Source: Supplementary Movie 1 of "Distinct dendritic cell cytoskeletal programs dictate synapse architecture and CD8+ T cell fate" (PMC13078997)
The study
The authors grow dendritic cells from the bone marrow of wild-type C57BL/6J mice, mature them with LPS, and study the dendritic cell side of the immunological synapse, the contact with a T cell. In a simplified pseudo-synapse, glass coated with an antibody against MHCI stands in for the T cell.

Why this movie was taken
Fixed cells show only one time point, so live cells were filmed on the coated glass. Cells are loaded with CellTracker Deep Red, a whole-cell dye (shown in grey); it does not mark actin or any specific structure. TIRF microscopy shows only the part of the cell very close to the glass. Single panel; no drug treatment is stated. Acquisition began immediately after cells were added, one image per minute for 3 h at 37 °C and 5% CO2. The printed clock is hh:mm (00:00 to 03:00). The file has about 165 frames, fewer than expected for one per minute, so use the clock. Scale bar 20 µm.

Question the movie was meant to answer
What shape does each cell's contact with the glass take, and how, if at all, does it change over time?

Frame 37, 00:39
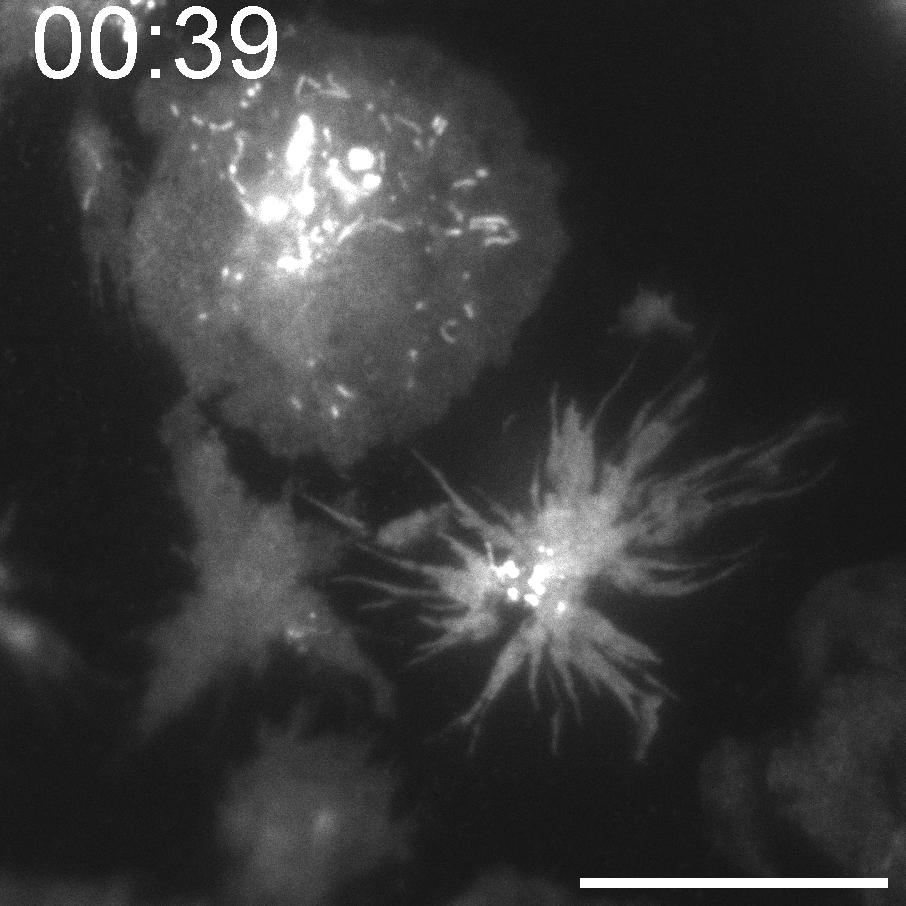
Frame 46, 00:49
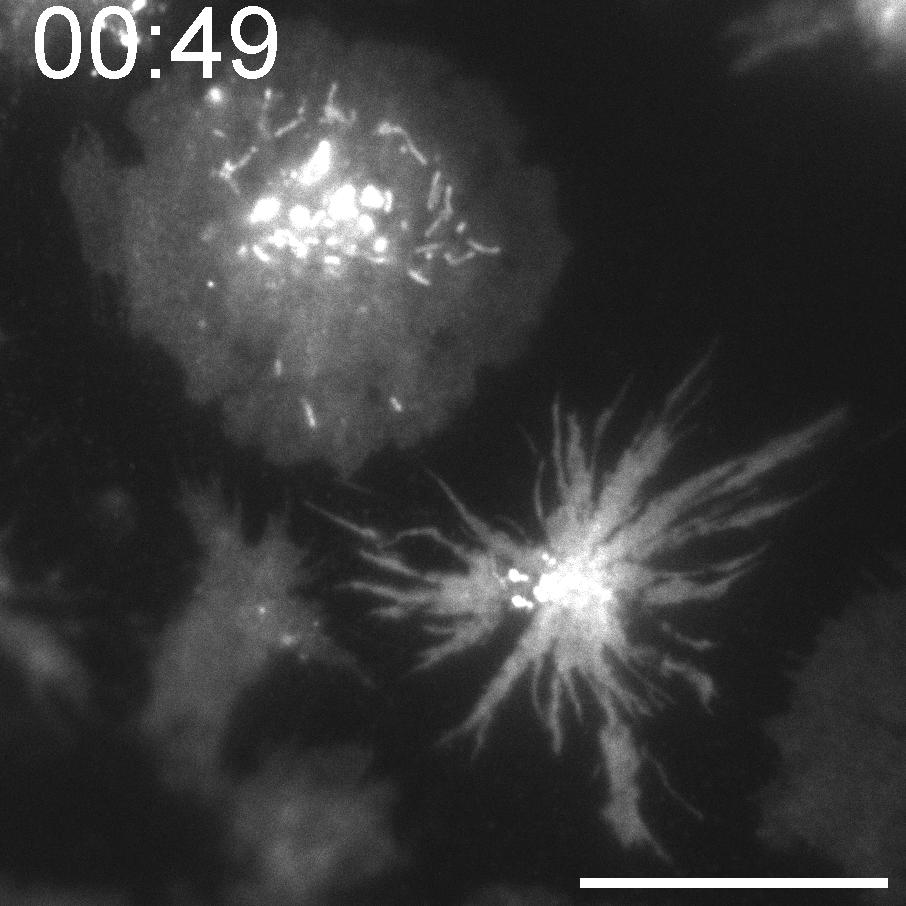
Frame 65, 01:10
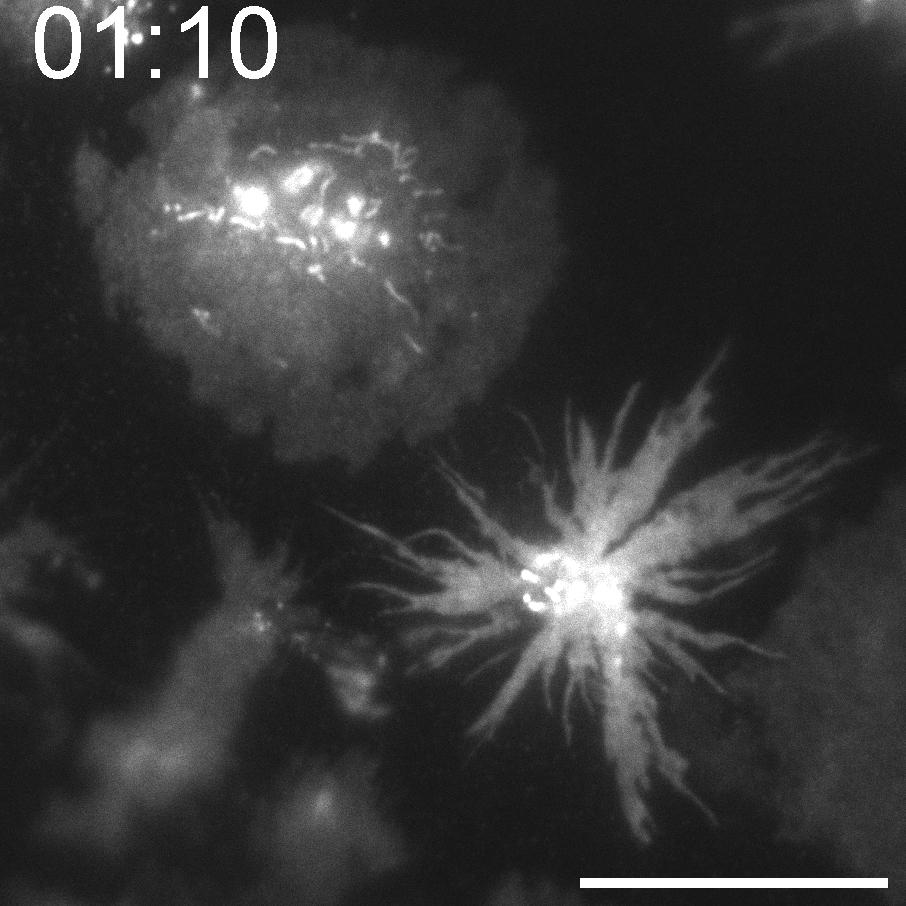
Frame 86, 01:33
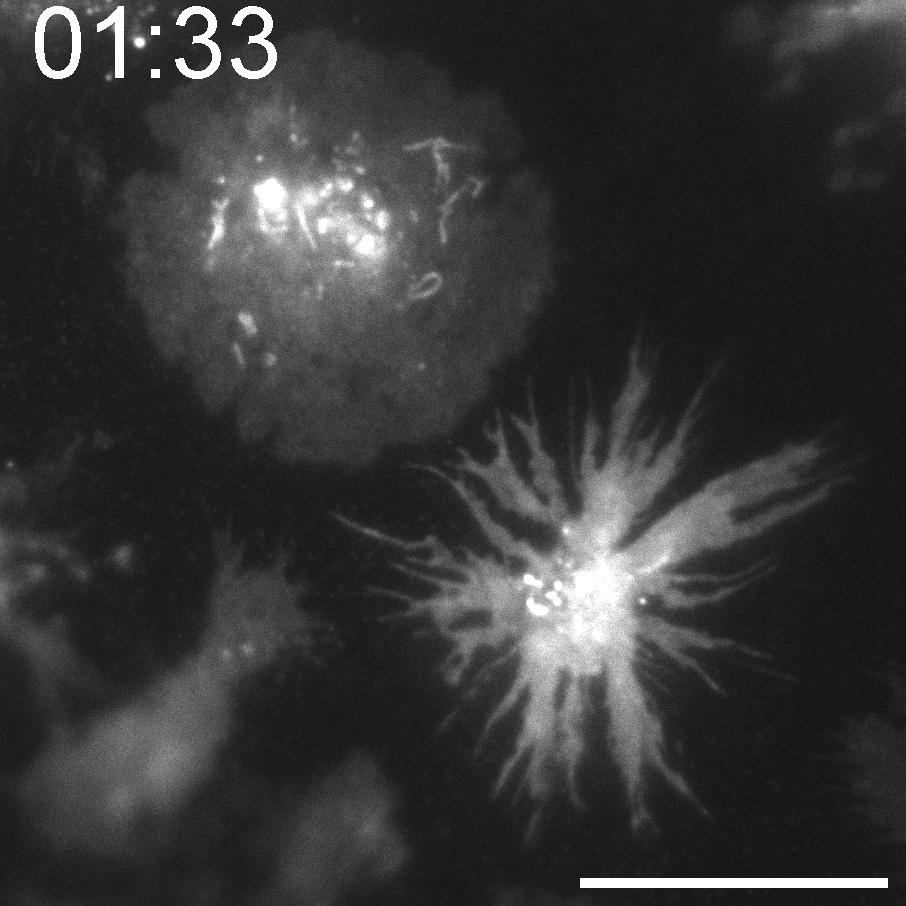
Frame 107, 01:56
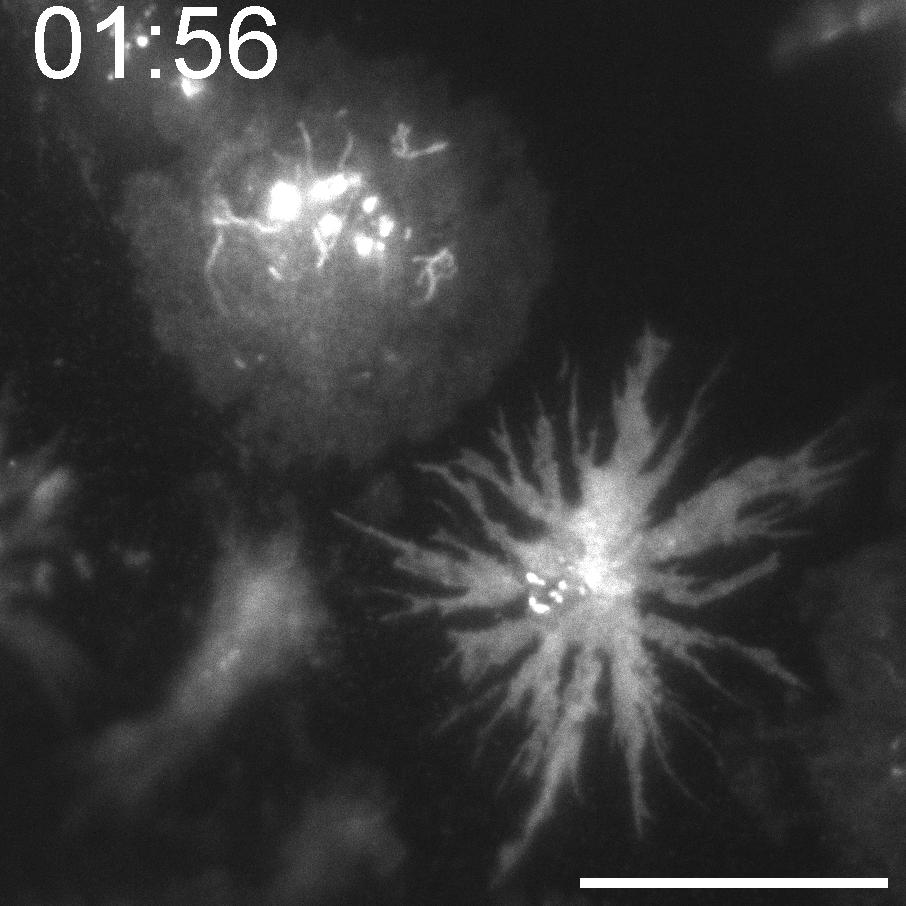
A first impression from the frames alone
A small group of bright round bodies keeps almost the same place and arrangement for about 2 h while the adjacent hub pulses and flows. Seen: from about 00:40, and very clearly from 01:26 to 03:00, the close-ups show nearly the same constellation (an upper elongated body, a lower hook, smaller dots to one side) at nearly the same site. The bright mass next to it condenses, surges into arms and disperses. Inference: organelles carried by flow or motors should rearrange in minutes, so these may be held to the ventral membrane, centrosome or glass. Candidates are docked endolysosomes, material in an invaginated pocket of captured MHCI membrane, or bodies already outside the cell under it.

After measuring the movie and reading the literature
Bright bodies stay pinned under one star-shaped cell
In one star-shaped dendritic cell, a small cluster of bright bodies moves about for roughly 15 minutes after landing and then stays almost fixed, mostly to within about 0.1 micrometre, over the same spot on the glass for about two hours while the cell material beside it keeps changing.

First the limits: this is one firework cell in one movie, and no test here can show what the bodies are or whether they lie inside the cell.

What is seen is solid. The cell spreads into a star on anti-MHCI glass and keeps a small group of very bright bodies beside its hub. No cluster is visible at frame 15; between frames 16 and 28 bright spots appear, fuse and string out. The final pattern is recognisable from about frame 31, still shifting until about 61, and nearly constant from 71, clock 01:17. After removing stage drift measured on bare-glass specks, the group stays still to 16-27 nm (SD) in frames 101-165. Five of six bodies wander by a median of 37-88 nm; one is less stable or less well resolved, and the upper-left body creeps about 0.12 um. 'Nearly the same arrangement' is right; 'frozen' is not.

Nothing else in the field behaves this way. A search for compact spots bright in at least 90% of focused late frames found six, all in or close to this group. In the pancake cell and in the hub, patterns are lost: similarity after 40 frames is 0.84 in the group against 0.05-0.15 elsewhere. Those controls are dimmer in local contrast (19-36 against 57), so signal-to-noise may add to the difference, but it holds when bright values are clipped hard (0.79 against 0.11-0.16).

The cause is inferred. The arms are partly glass-fixed, so organelles could be caught at a firmly adherent, non-flowing patch of lower membrane. The main rival is material already outside, trapped or shed. The tests conflict: the cleft beside the hook never becomes as dark as bare glass (49 against 26), yet the hook does not move when the cleft opens (0.2/0.4 px), and a bright pair at another cell's edge also holds still for about 40 minutes. I put the two at 45% and 30%.

The source paper uses the movie to say that both shapes are stable; Figure 1C shows the same cells without comment on the bodies. Its CD70-bright compartments are an untested candidate. Gathering of organelles at the dendritic cell synapse is known, as is a stable CD40 cluster. What remains is a single example of long pinning after arrival. Marking LAMP1, mitochondria and CD70 with a quenchable surface dye, in many firework cells, would settle it.

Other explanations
(1) Material already outside the cell, trapped beneath it or shed onto the glass. For: tens-of-nm immobility; hook unmoved as a cleft opens beside it (frames 120-128 darkest); the lower-left pair at a footprint edge is glass-fixed. Against: the firework cell never withdraws and leaves them; cleft stays above bare glass (49 against 26). About 30%.

(2) Pockets of captured MHCI membrane or stalled uptake. For: fits fixed places and the coat. Against: a cytosolic dye would not obviously make pockets brighter than cytosol; no marker. About 10%.

(3) Cluster held around the centrosome. For: compact, near the hub. Against: the hub beside it turns over (0.05 at lag 40); no centrosome marker. About 10%.

(4) Different bodies exchanging through fixed sites. Against: shape and spacing persist minute to minute. One image a minute cannot wholly exclude it. Under 5%.

(5) Dirt, coating defect or camera/display artefact. Against: absent before the cell, rearranged under it, then followed stage drift. Effectively excluded.

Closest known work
Nearest opened: PMC4780025 (relevant passages), review of the dendritic cell synapse: MTOC, late endosomal tubules and IL-12 vesicles gather at the contact. Same: organelles at the contact. Left as new: long pinning to fixed points after arrival, in one cell.
PMC13220446 (passages): stable central CD40 cluster in live TIRF of BMDC pseudo-synapses from about 20 min; central actin flow slow (2.93 against 25.75 nm/s). Same: stable ventral structure on similar glass. Differs: a surface receptor needing its ligand.
PMC12804990 (passages): centrioles cluster near the cell centre in dendritic cell synapses. Differs: not organelles at the glass.
PMC12528690 (passages): apoptotic cells leave membrane anchored to the substrate that rounds into vesicles. Supports rival 1 in kind; here the cell stays spread.
Search result only, not opened: PMC6401660 (lysosome recruitment in B cells on immobilised antigen), PMC10511056 (stably docked granules), PMC4749546 (stable mitochondria in neurons), PMC13703789 (lysosomes at focal adhesions), PMC4878183 (lysosome exocytosis at contact compartments). Anchored organelles are therefore a known kind. All 10 searches were used, on open papers' titles and abstracts only.

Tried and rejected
Phase-correlation tracking against frame 100 was unstable and dropped; template matching replaced it. Drift with a template registered by the constellation was partly circular, so it was redone from bare-glass specks alone. Automatic peak list of 20 points included noise; six real bodies kept. My first wording that the control organelles are equally bright was wrong and is withdrawn; the clip test was run instead. Inside/outside by cleft darkness: run, indecisive. Inside/outside by bleaching: not possible, pixels saturated. Far-left dots as a second example: rejected, they rearrange. Lower-left pair as a repeat: too short.

